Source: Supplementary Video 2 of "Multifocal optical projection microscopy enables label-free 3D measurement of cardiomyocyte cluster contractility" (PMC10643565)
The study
The authors add an electrically tunable lens to an optical projection tomography setup, so that focus can be shifted without moving the sample or objective. They film clusters of cardiomyocytes derived from human induced pluripotent stem cells, embedded in Geltrex hydrogel, and measure their motion by optical flow.

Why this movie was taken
It belongs to the experiment in which clusters were filmed at 21 focal planes and several angles, at 37 °C with a 10x/0.28 NA objective. It shows one cluster in label-free brightfield (no fluorescent marker) at planes 1, 11 and 21, from the proximal, central and distal groups. The three panels are presumably in that order, left to right, but are not labelled. The planes were recorded separately and aligned in time afterwards. No drug is mentioned. The printed clock runs from 0 to 5.95 s (written "5:95 s"), 0.05 s per frame if evenly spaced. No scale bar; which numbered cluster this is, is not certain.

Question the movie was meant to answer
What motion of the cluster can be seen in each focal plane, and is it alike or different between planes?

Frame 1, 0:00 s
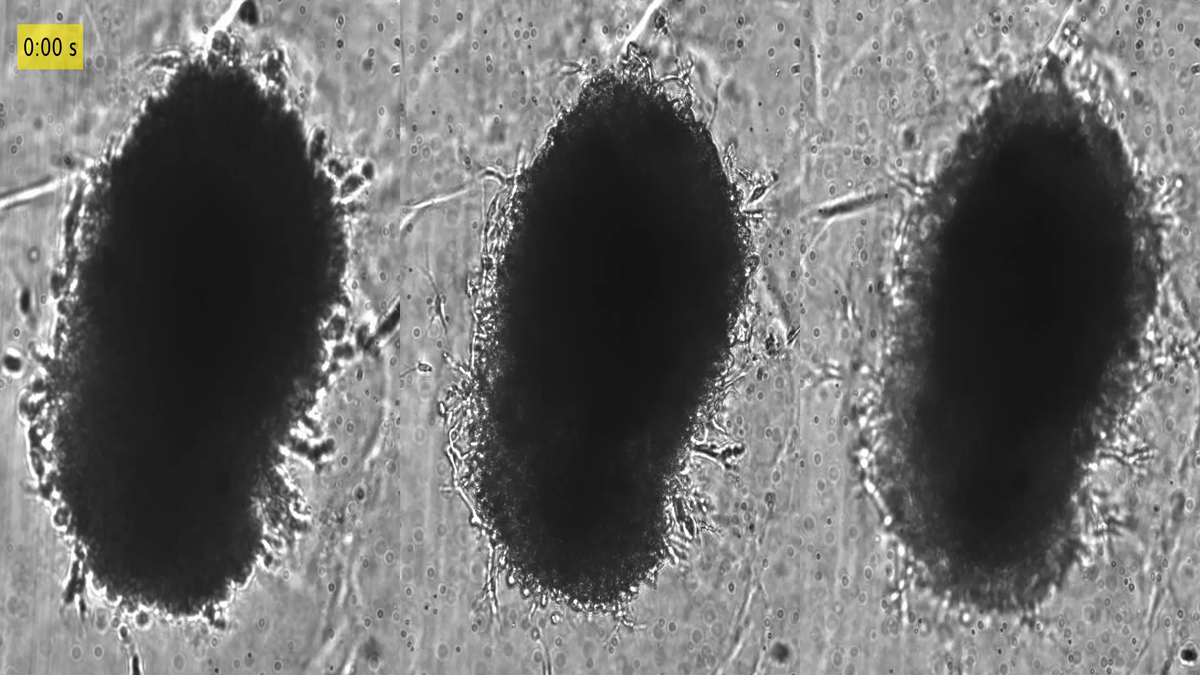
The system is a compact, elongated cluster of cardiomyocytes derived from human induced pluripotent stem cells, held in Geltrex. In such cells generally, immature pacemaking triggers action potentials, gap junctions pass them from cell to cell, calcium enters and is released from internal stores, and sarcomeres shorten; calcium removal then lets the tissue relax. If the cells are well coupled, the cluster should contract as one body, pulling on the gel and recoiling with it. The experiment asks whether that motion looks alike at three depths, recorded separately, so any synchrony between panels partly reflects later alignment.

The cells are packed so thickly that the core blocks nearly all transmitted light, leaving the rim as the place where motion can be read. There, rounded cells and short, branching processes extend into the matrix, suggesting living attachment to the gel; longer, thin strands lie farther out, possibly spread non-muscle cells or fibres of matrix. The rim cells are resolved most crisply in the presumed central plane, while the other two sample the same outline with more defocus. The cluster appears intact, but one frame cannot tell whether it is resting or contracting, so this serves only as the reference shape.

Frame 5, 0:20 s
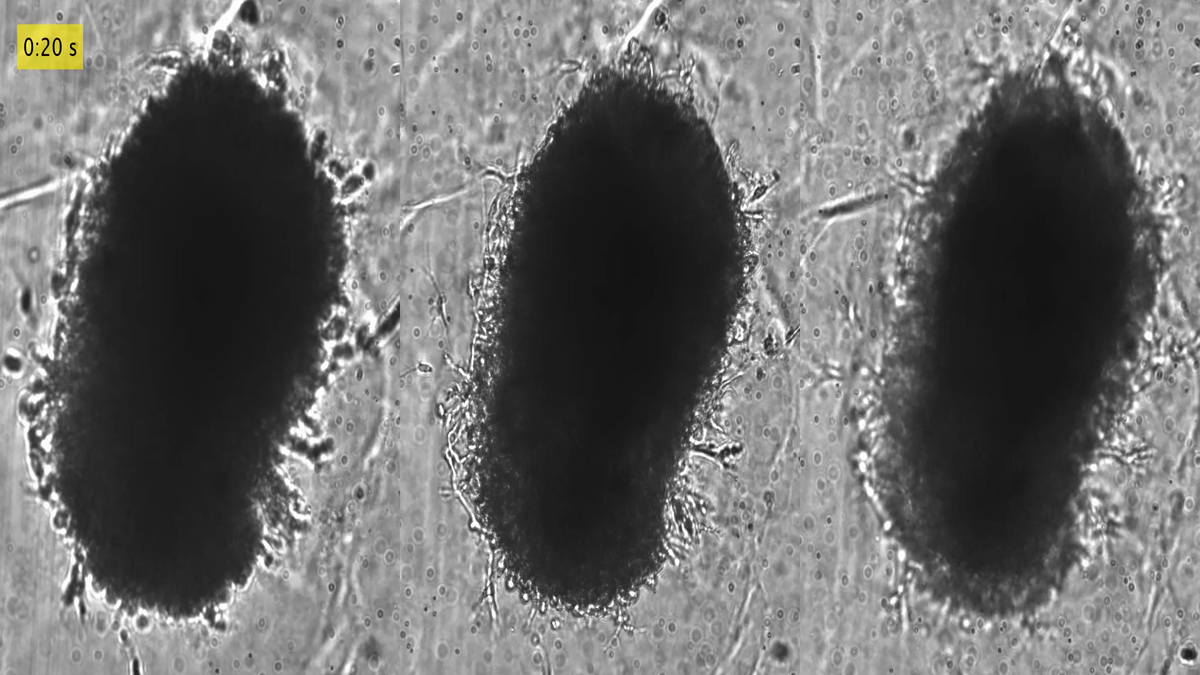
The cluster has begun a beat, and all three planes are already involved. Its cells hold still until about 0.10 s; then at 0.15 s the lower pole blurs along the long axis in the central plane and moves in the distal plane too. By 0.20 s the upper pole follows there, and the proximal plane is just starting at its own lower pole. Both poles push outward while the flanks of the waist draw inward, so the body becomes slightly longer and narrower.

Such an abrupt start after stillness fits many coupled cells shortening almost together, and suggests the opening shape was the resting one. Muscle keeps nearly the same volume as it shortens, so many cells probably run around the girth and squeeze tissue toward the ends; a tilt of the body could add to this. The lower pole's lead of roughly 0.05 s may mean that activation starts near it, or that this end is freer to move. A rapid release from a held contraction remains possible until the cycle is complete.

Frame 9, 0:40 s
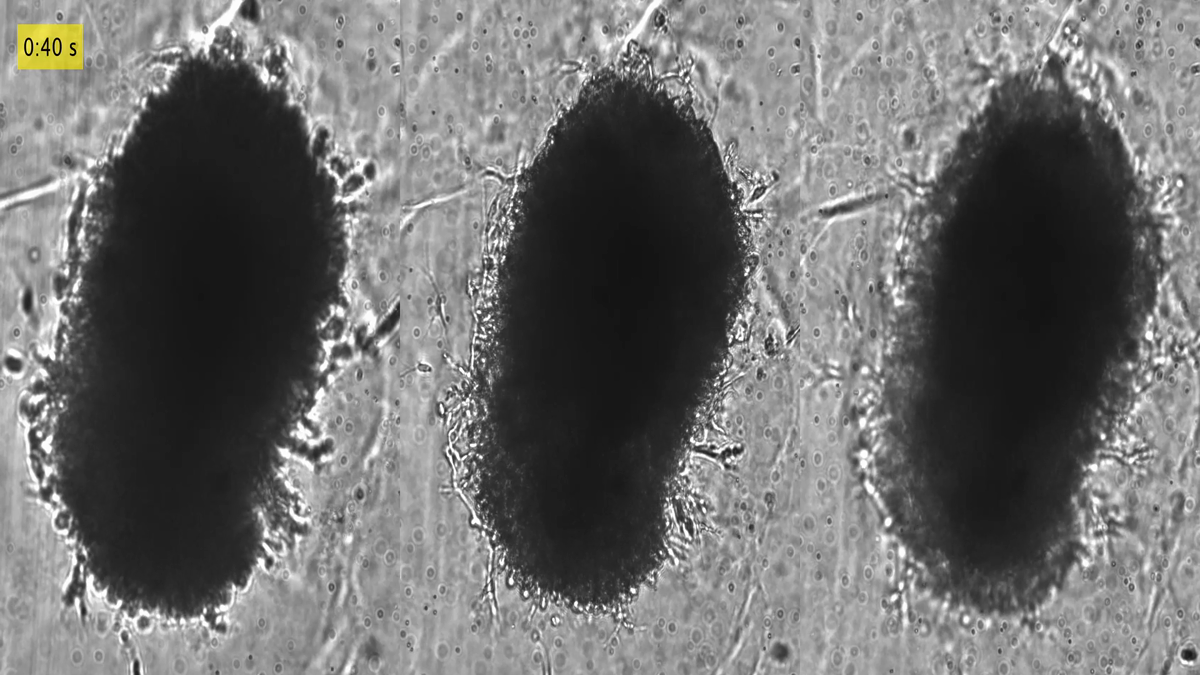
The cluster reaches peak contraction and turns to relaxation within this interval. The central and distal planes are most deformed at 0.25–0.30 s and about half recovered by 0.40 s; the proximal plane peaks at 0.30–0.35 s and has only started back. At the peak the body is about 2–3% longer from pole to pole and about 2–2.5% narrower at the waist, by nearly the same amount in each plane.

Shortening took only about 0.1–0.15 s, as expected when a shared action potential releases calcium in all the cells almost at once. The return probably reflects calcium uptake, cross-bridge detachment and elastic recoil of the gel and stretched tissue. The branched processes at the border move inward with the flank by somewhat more than half as much, and the gel beyond them by less, so the contraction does load the matrix. The proximal plane's lag of about 0.05 s is within one frame of alignment error between separate recordings.

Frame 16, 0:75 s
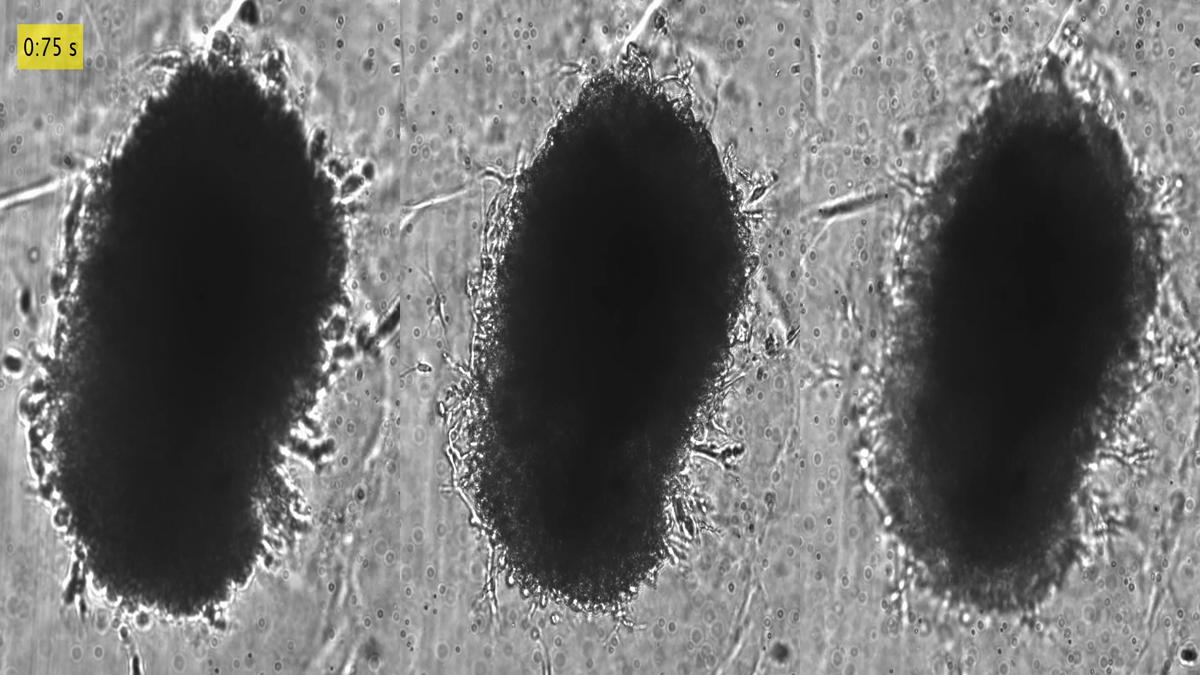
The cluster completes its first relaxation and enters diastole. The central and distal planes are almost back to their opening shape by about 0.50 s, and the proximal plane by about 0.55–0.60 s; the poles have drawn back and the waist has widened again. What remains is a slow tail of less than a tenth of the stroke, which fades by 0.75 s, when every plane is nearly motionless.

Returning to the opening shape shows that that shape was the resting one and that the brief deformation was the contraction. In other sheets of such cells, relaxation also has a fast and a slow phase, attributed to calcium uptake into stores and then, probably, calcium export by sodium–calcium exchange [PMC7511828]; viscoelastic creep of the gel could give the same tail, and this movie does not show calcium. The whole contraction and fast relaxation lasted only about 0.35–0.4 s, leaving the tissue at rest for longer than it is active.

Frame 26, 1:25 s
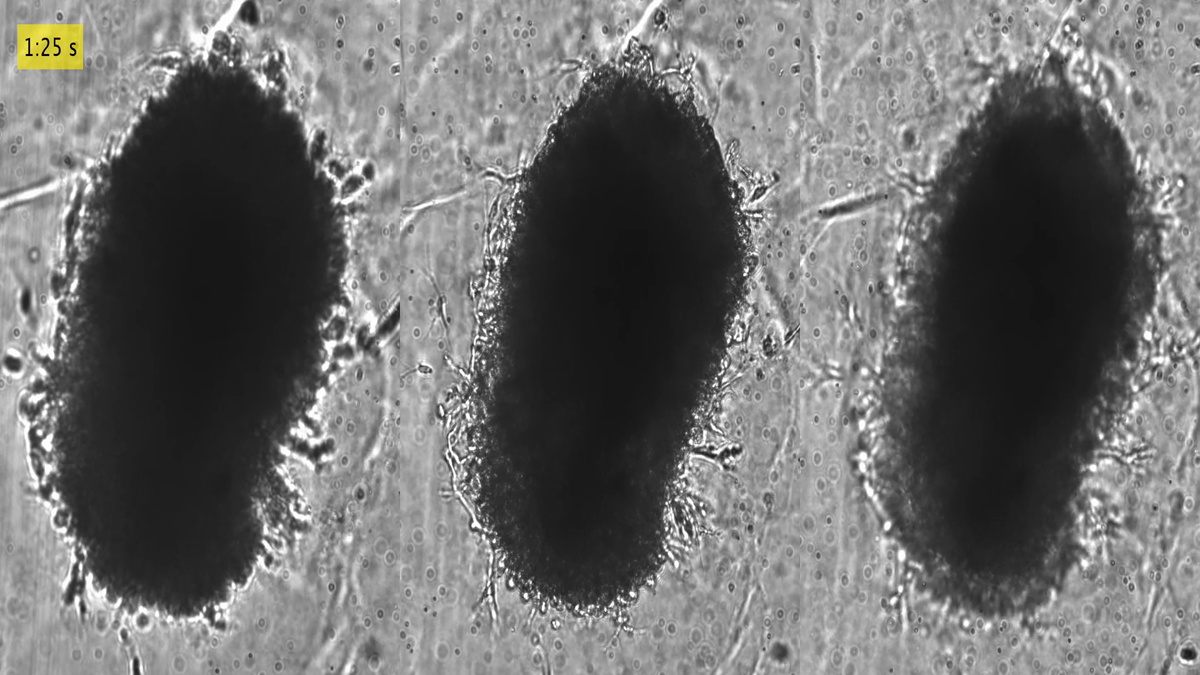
The cluster rests until about 1.05 s, then starts a second beat, this time at visibly different moments in the three recordings. The central plane's lower pole moves first, at about 1.10 s, and the plane is at full contraction by 1.20 s. The distal plane starts at about 1.15–1.20 s and is close to its peak at 1.25 s. The proximal plane is only beginning, at its lower pole, by 1.25 s. Each repeats the first pattern: poles outward, waist inward, and the lower pole leading the upper by about 0.05 s.

The central onsets are about 0.93 s apart, a plausible interval for spontaneous pacemaking in such cells at 37 °C. Because the first beats nearly coincided, a fixed alignment error or a fixed conduction delay across depth should have kept the second beats equally close. Their spread to roughly 0.1–0.2 s instead suggests that the cluster beat at slightly different rates when each plane was filmed.

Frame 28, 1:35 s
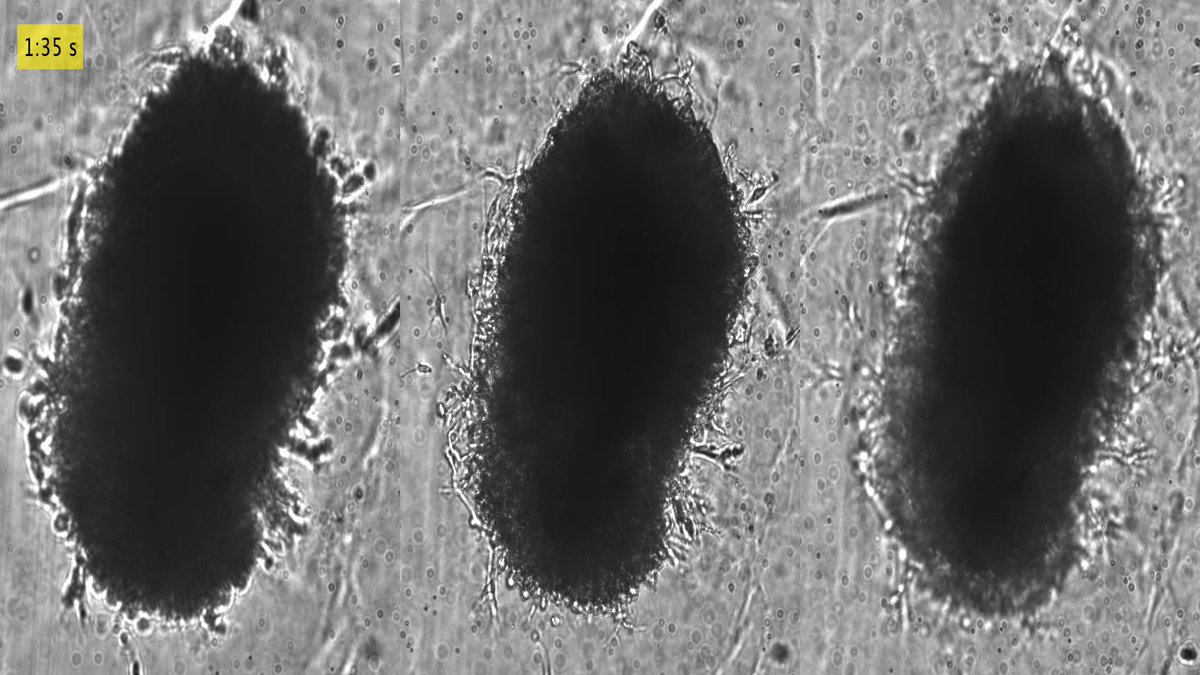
The three recordings now catch the second beat in different phases. The central plane relaxes quickly, its poles drawing back and its waist widening, and has lost about two thirds of its deformation by 1.35 s. The distal plane reaches peak contraction at about 1.30 s and is just turning back. The proximal plane contracts strongly: its lower pole, then its upper pole, push outward while the waist narrows, bringing it close to its peak at 1.35 s.

The stroke is close to that of the first beat in size and shape, so the same coupled cells are probably working against the same attachments each time. The processes at the border are pulled inward with the flank and released with it, which shows that they are mechanically linked to the contracting body. A single cluster cannot be relaxing and contracting as one coupled body at the same instant, so the phase difference belongs most likely to the separate recordings.

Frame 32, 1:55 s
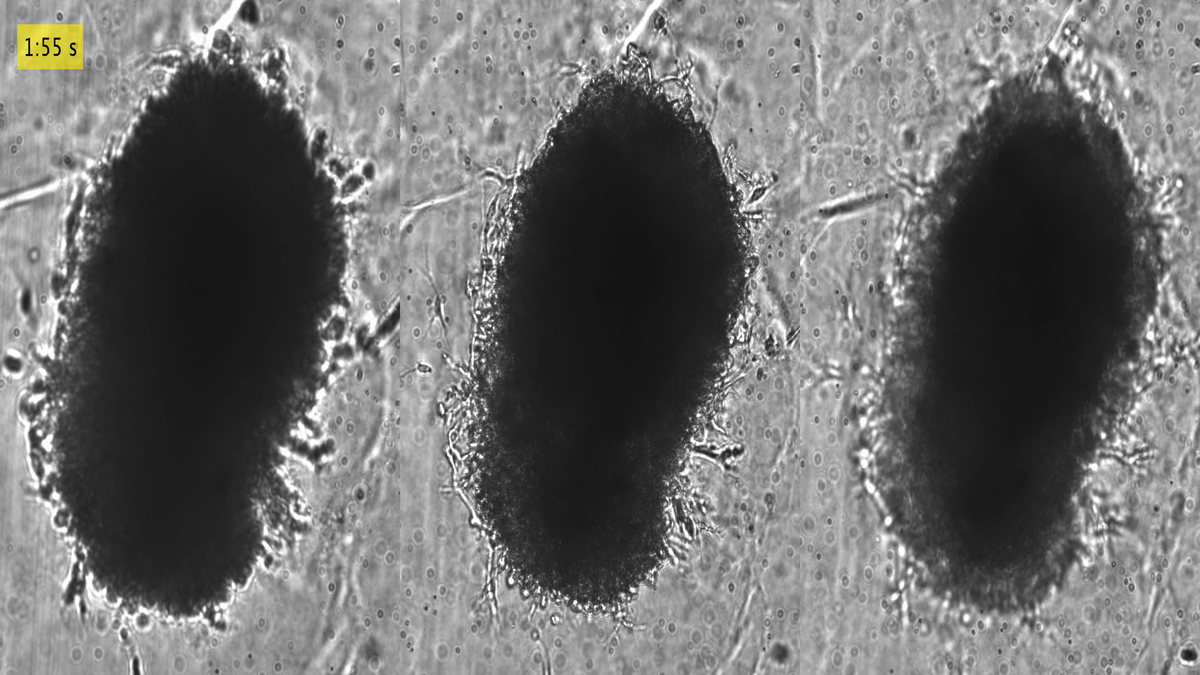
The proximal plane peaks and then relaxes, completing the second beat in this recording. It is most elongated at about 1.40 s, is half recovered at about 1.52 s, and keeps about a third of its deformation at 1.55 s; the grainy fringe reappears along the flanks as the waist widens. The distal plane, half recovered at about 1.42 s, is almost at rest by 1.50–1.55 s. The central plane passes into its slow tail after about 1.40 s and is still.

In each plane about 0.2 s separates half contraction from half relaxation, so the duration of the mechanical twitch is alike even though its timing differs. That fits one cell population with the same calcium cycling, filmed on different beats. The lower pole leads clearly during contraction, but both poles recover almost together, so the lead belongs to activation or early force rather than to a fixed delay in the images.

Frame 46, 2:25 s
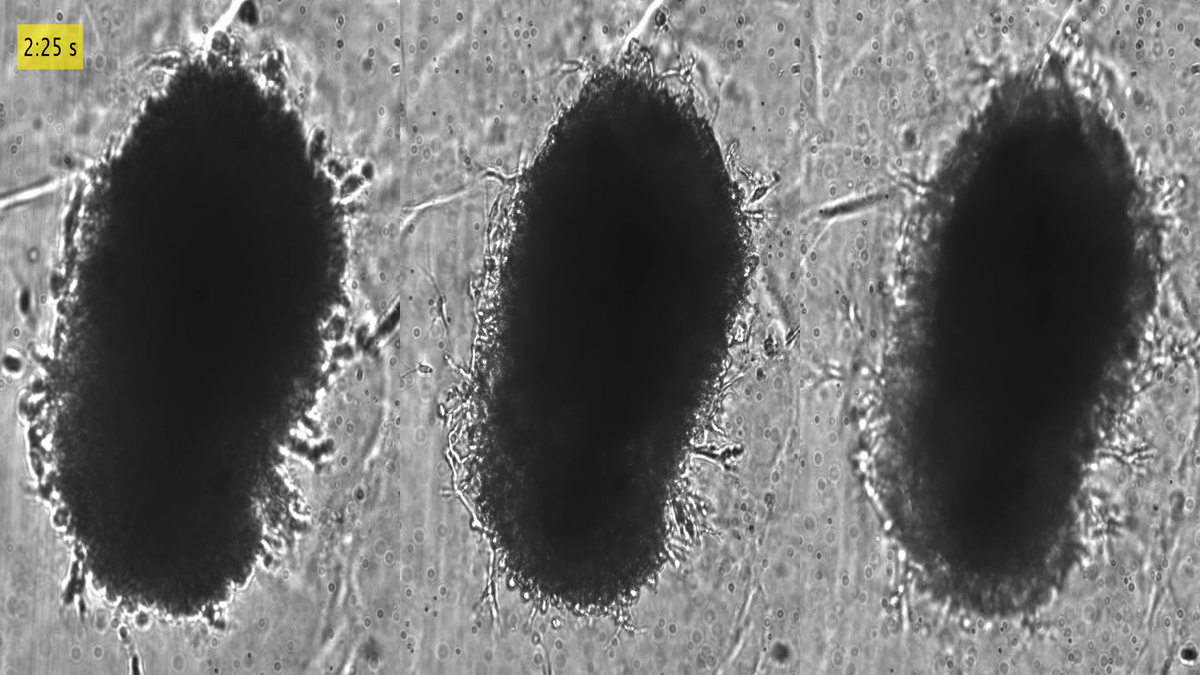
The cluster spends most of this interval in diastole and then starts a third beat in two of the three recordings. The proximal plane finishes relaxing by about 1.65 s, and all planes stay nearly still until about 2.00 s. The central plane contracts from about 2.00–2.05 s and peaks at 2.15–2.20 s; by 2.25 s it has begun to relax. The distal plane starts at about 2.20 s and is halfway into its contraction at 2.25 s. The proximal plane is still at rest.

The central interval is now about 0.96 s, close to 60 beats per minute, while the distal one is about 1.03 s. Regular repetition within each plane fits steady spontaneous pacemaking shared through gap junctions, and the small difference in rate makes the offset between planes grow beat by beat. The waist narrows and the poles advance as before, so the early loss of grain at the lower pole is mostly tissue moving quickly during the exposure and through focus.

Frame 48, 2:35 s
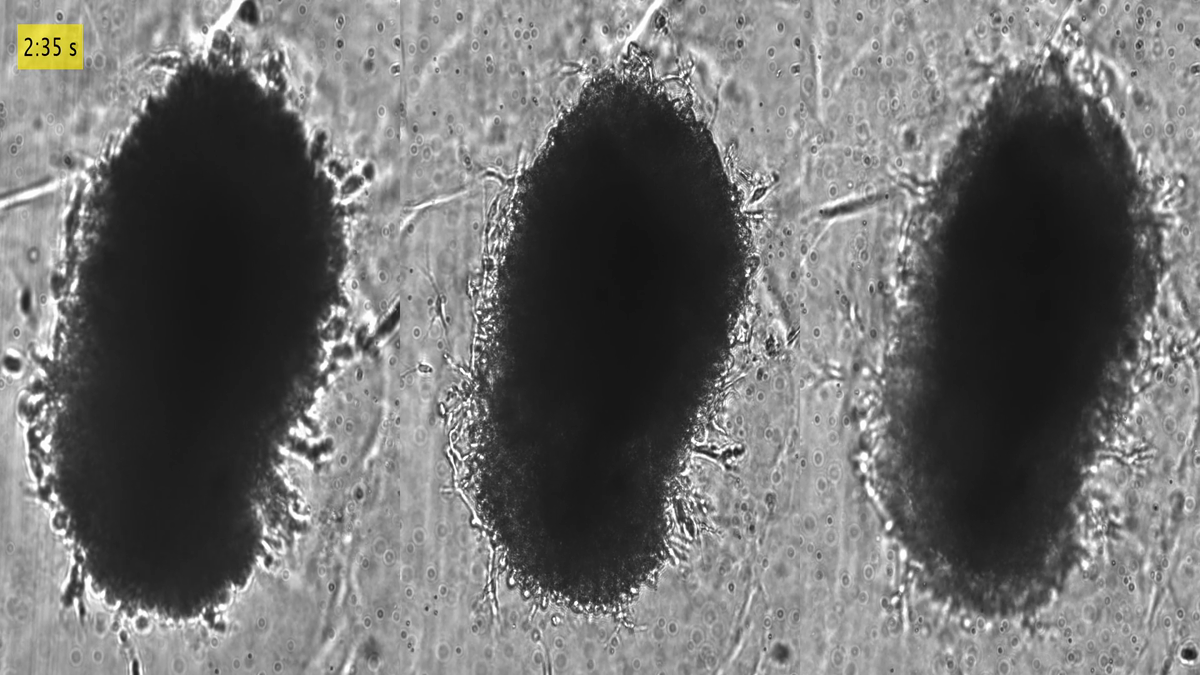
The proximal plane starts its third beat at 2.35 s, just as the distal plane reaches full contraction and the central plane finishes relaxing. The proximal cells hold still until 2.30 s; then the lower pole pushes outward within one frame, blurring the lower core, while the upper pole has yet to move. The distal plane is longest and narrowest at about 2.35 s. The central plane's poles have drawn back, and the grain in its lower core is returning as the tissue slows and regains its resting position.

The proximal onset now trails the central one by about 0.3 s, against about 0.05 s in the first beat. In sheets of such cells, excitation travels at roughly 10–20 cm/s [PMC7844414, PMC7511828], which would probably cross a cluster in hundredths of a second, and conduction should not slow so steadily from beat to beat. A slightly longer cycle while the proximal plane was filmed explains the growth better.

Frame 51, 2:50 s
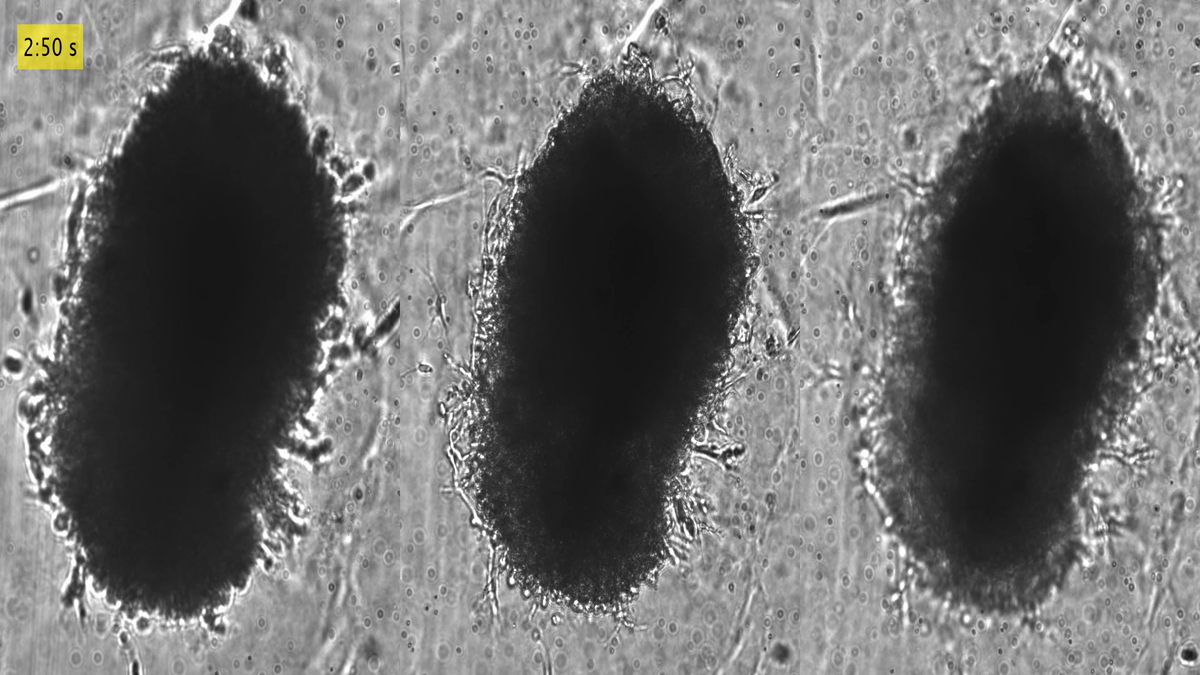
The proximal plane reaches peak contraction, while the other two planes relax. After its start at 2.35 s the proximal upper pole follows the lower one outward and the waist narrows on both flanks, so the body is at its longest at about 2.45 s and only just beginning to return at 2.50 s. The distal plane is half recovered at about 2.45 s and four fifths recovered by 2.50 s. The central plane shows only the last slow tail before diastole.

Shortening again took about 0.1 s and is held only briefly, which fits rapid, nearly synchronous activation of coupled cells followed by calcium removal. The proximal stroke matches its first two, and in every plane the deformation amounts to the same few per cent of the cluster's size. The loose border cells and branched processes travel inward with the flank by more than half its displacement, so they are being pulled by the muscle rather than holding it fixed.

